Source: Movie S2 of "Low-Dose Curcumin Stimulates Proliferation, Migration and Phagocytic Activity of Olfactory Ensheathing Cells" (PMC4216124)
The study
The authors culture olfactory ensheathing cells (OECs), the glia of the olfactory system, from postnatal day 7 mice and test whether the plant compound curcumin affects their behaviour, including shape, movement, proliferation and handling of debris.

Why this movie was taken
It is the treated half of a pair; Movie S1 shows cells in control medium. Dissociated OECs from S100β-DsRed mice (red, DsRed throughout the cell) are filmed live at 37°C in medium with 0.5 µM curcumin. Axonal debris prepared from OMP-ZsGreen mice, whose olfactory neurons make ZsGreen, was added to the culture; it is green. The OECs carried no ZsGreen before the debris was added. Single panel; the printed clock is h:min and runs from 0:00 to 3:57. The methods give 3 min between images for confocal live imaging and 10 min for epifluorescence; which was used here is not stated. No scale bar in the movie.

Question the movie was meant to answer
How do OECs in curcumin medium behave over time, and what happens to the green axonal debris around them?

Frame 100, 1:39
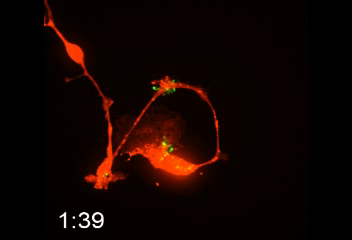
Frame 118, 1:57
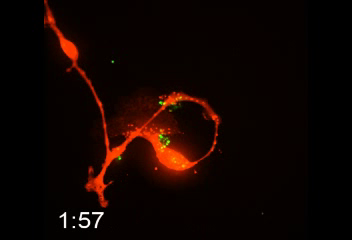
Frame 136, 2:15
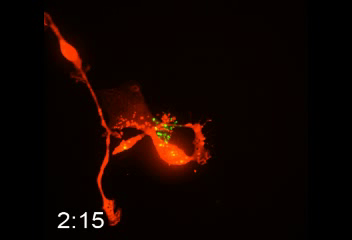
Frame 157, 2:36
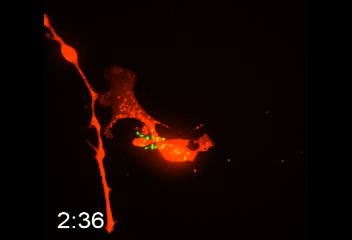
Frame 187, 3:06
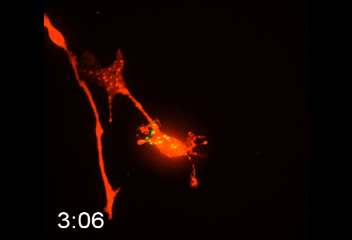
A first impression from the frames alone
A process appears to cross, attach to and be reabsorbed at its own cell's neck. Seen: the strand crosses or touches the neck by about 1:51. The far lobe is then tethered there, the arc to the body thins to a thread, and the lobe collapses into the neck and body side by about 2:45. Inference: if the strand belongs to this cell, a distal segment is taken back through a new self-contact rather than along its original path. That would mean self-adhesion, self-fusion or engulfment of its own severed segment. Simple overlap with ordinary retraction, or absorption of a fragment of another cell, is also possible.

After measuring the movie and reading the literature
Looped cell arm retracts across its own body
In one filmed nose-nerve support cell, a long looped arm came to cross the cell's own neck and was then pulled in; the arm more likely slid across the neck than fused with it, but the film cannot settle this.

This is one event in one cell, and the tests that would settle it (depth at the crossing, photoconversion of the lobe, a nuclear dye) cannot be run on the movie.

What is seen: the cell has a long process that arches from the body to a blebby, debris-covered hub and down to a free end. As the body swings round, the process comes to lie across the cell's own neck at about 1:48-1:51. The loop so closed shrinks from 3334 px at 1:45 to 118 px at 2:24. The far lobe keeps its size until about 2:27 and is gone as a separate lobe by 2:42. The crossing and the disappearance are real.

The new-attachment reading is not supported. The strand runs straight through the crossing at all five well-fitted time points from 1:51 to 2:03, with median kinks of 0 to -5 degrees. Debris on the strand and neck moves across a nearly fixed neck, from 1% to 70% on its left between 2:18 and 2:33. Nor is the original path abandoned: a thick mass runs down the arc to the body by about 2:15-2:21, and the link behind it thins, then recovers, with no recoil.

What speaks against my reading: straightness cannot be tested after 2:09, before the lobe collapses. A neighbouring process that touched the lobe is bent by 21-37 degrees in contact but stays bent after release, so it is a weak standard for attachment. Part of the debris later returns, to 39-55% on the left, and debris from hub and neck had mixed. Hub tracking failed. Red is saturated.

The simplest account, inferred at about 65%, is one continuous trailing process pulled in like a noose across the cell. Brief self-adhesion is the main rival; self-fusion and a second cell are less likely but not excluded. What drives the retraction is untested.

Movie S1 has no comparable process, so there is no repeat and no fair negative. The paper describes long processes that extend and retract, not this crossing. Its Fig. 5G shows this very cell labelled 'control', while the movie file is labelled curcumin; Fig. 5H is swapped likewise. No drug effect should be read from it.

Trailing-process retraction in OECs (PMC5498622) and retraction of entangled protrusions in dendritic cells (PMC7265309) are known. Only the geometry, across the cell's own neck, is left as new, and it is minor.

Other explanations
1. Self-adhesion at the crossing without fusion, then retraction (about 20%). For: the lobe tapers at the neck for about 35 min, these cells do stick to each other, and attachment after 2:09 is untested. Against: no kink at 1:51-2:03; debris crosses the neck.

2. Self-fusion, or engulfment of a severed own segment (about 7%). For: the lobe vanishes at the neck, and the hub-arc link was very thin at 2:09-2:18. Against: the link recovered, there was no recoil, and arc material went home by its own path. Saturated red prevents a mixing test.

3. The lobe is a fragment or soma of another cell being absorbed (about 6%). For: spindle shape, no nuclear dye. Against: continuous strand from 0:00, and no second body afterwards.

4. Focus or repeated-frame artefact (under 2%). The repeats are regular 3-frame holds and the event spans many independent time points.

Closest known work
Nearest opened: PMC5498622 (passages). In cultured OECs, lowering myosin II activity at the rear makes the trailing process collapse and retract, and speeds up the soma. Same: trailing-process retraction in OECs. Differs: no looped process or self-crossing in the passages read.

PMC7265309 (passages opened): dendritic cells retract entangled or competing protrusions through microtubules, Lfc and myosin II, and fragment when this fails. Same: an awkward protrusion is withdrawn and the cell stays whole. Differs: cell type; entanglement around obstacles, not the cell's own neck.

PMC4216124 (source, opened): the same cell; long OEC processes retract. Differs: the crossing is not mentioned.

PMC2959082 (search opening only, not opened): self-avoidance of same-cell neurites. Neuronal.

Left as new: only the geometry, a process retracted across its own cell's neck (1 event). Searches on self-contact and self-fusion found no match; epithelial self-contact fusion is recalled from memory only.

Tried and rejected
Template tracking of the red hub locked on to the soma. Perpendicular kink tracing was captured by the neck edge. Single-setting axis fits were replaced by fits over many thresholds and boxes, which also showed that the neighbour's bend outlasts its contact, so it was downgraded as a comparator. Debris sliding was re-run with the lobe's granule removed and three dividing lines; it holds, with partial return. Fluorescence conservation was rejected because red is saturated. Severing with recoil was looked for and not seen. No curcumin effect is claimed, because the figure and movie labels conflict.

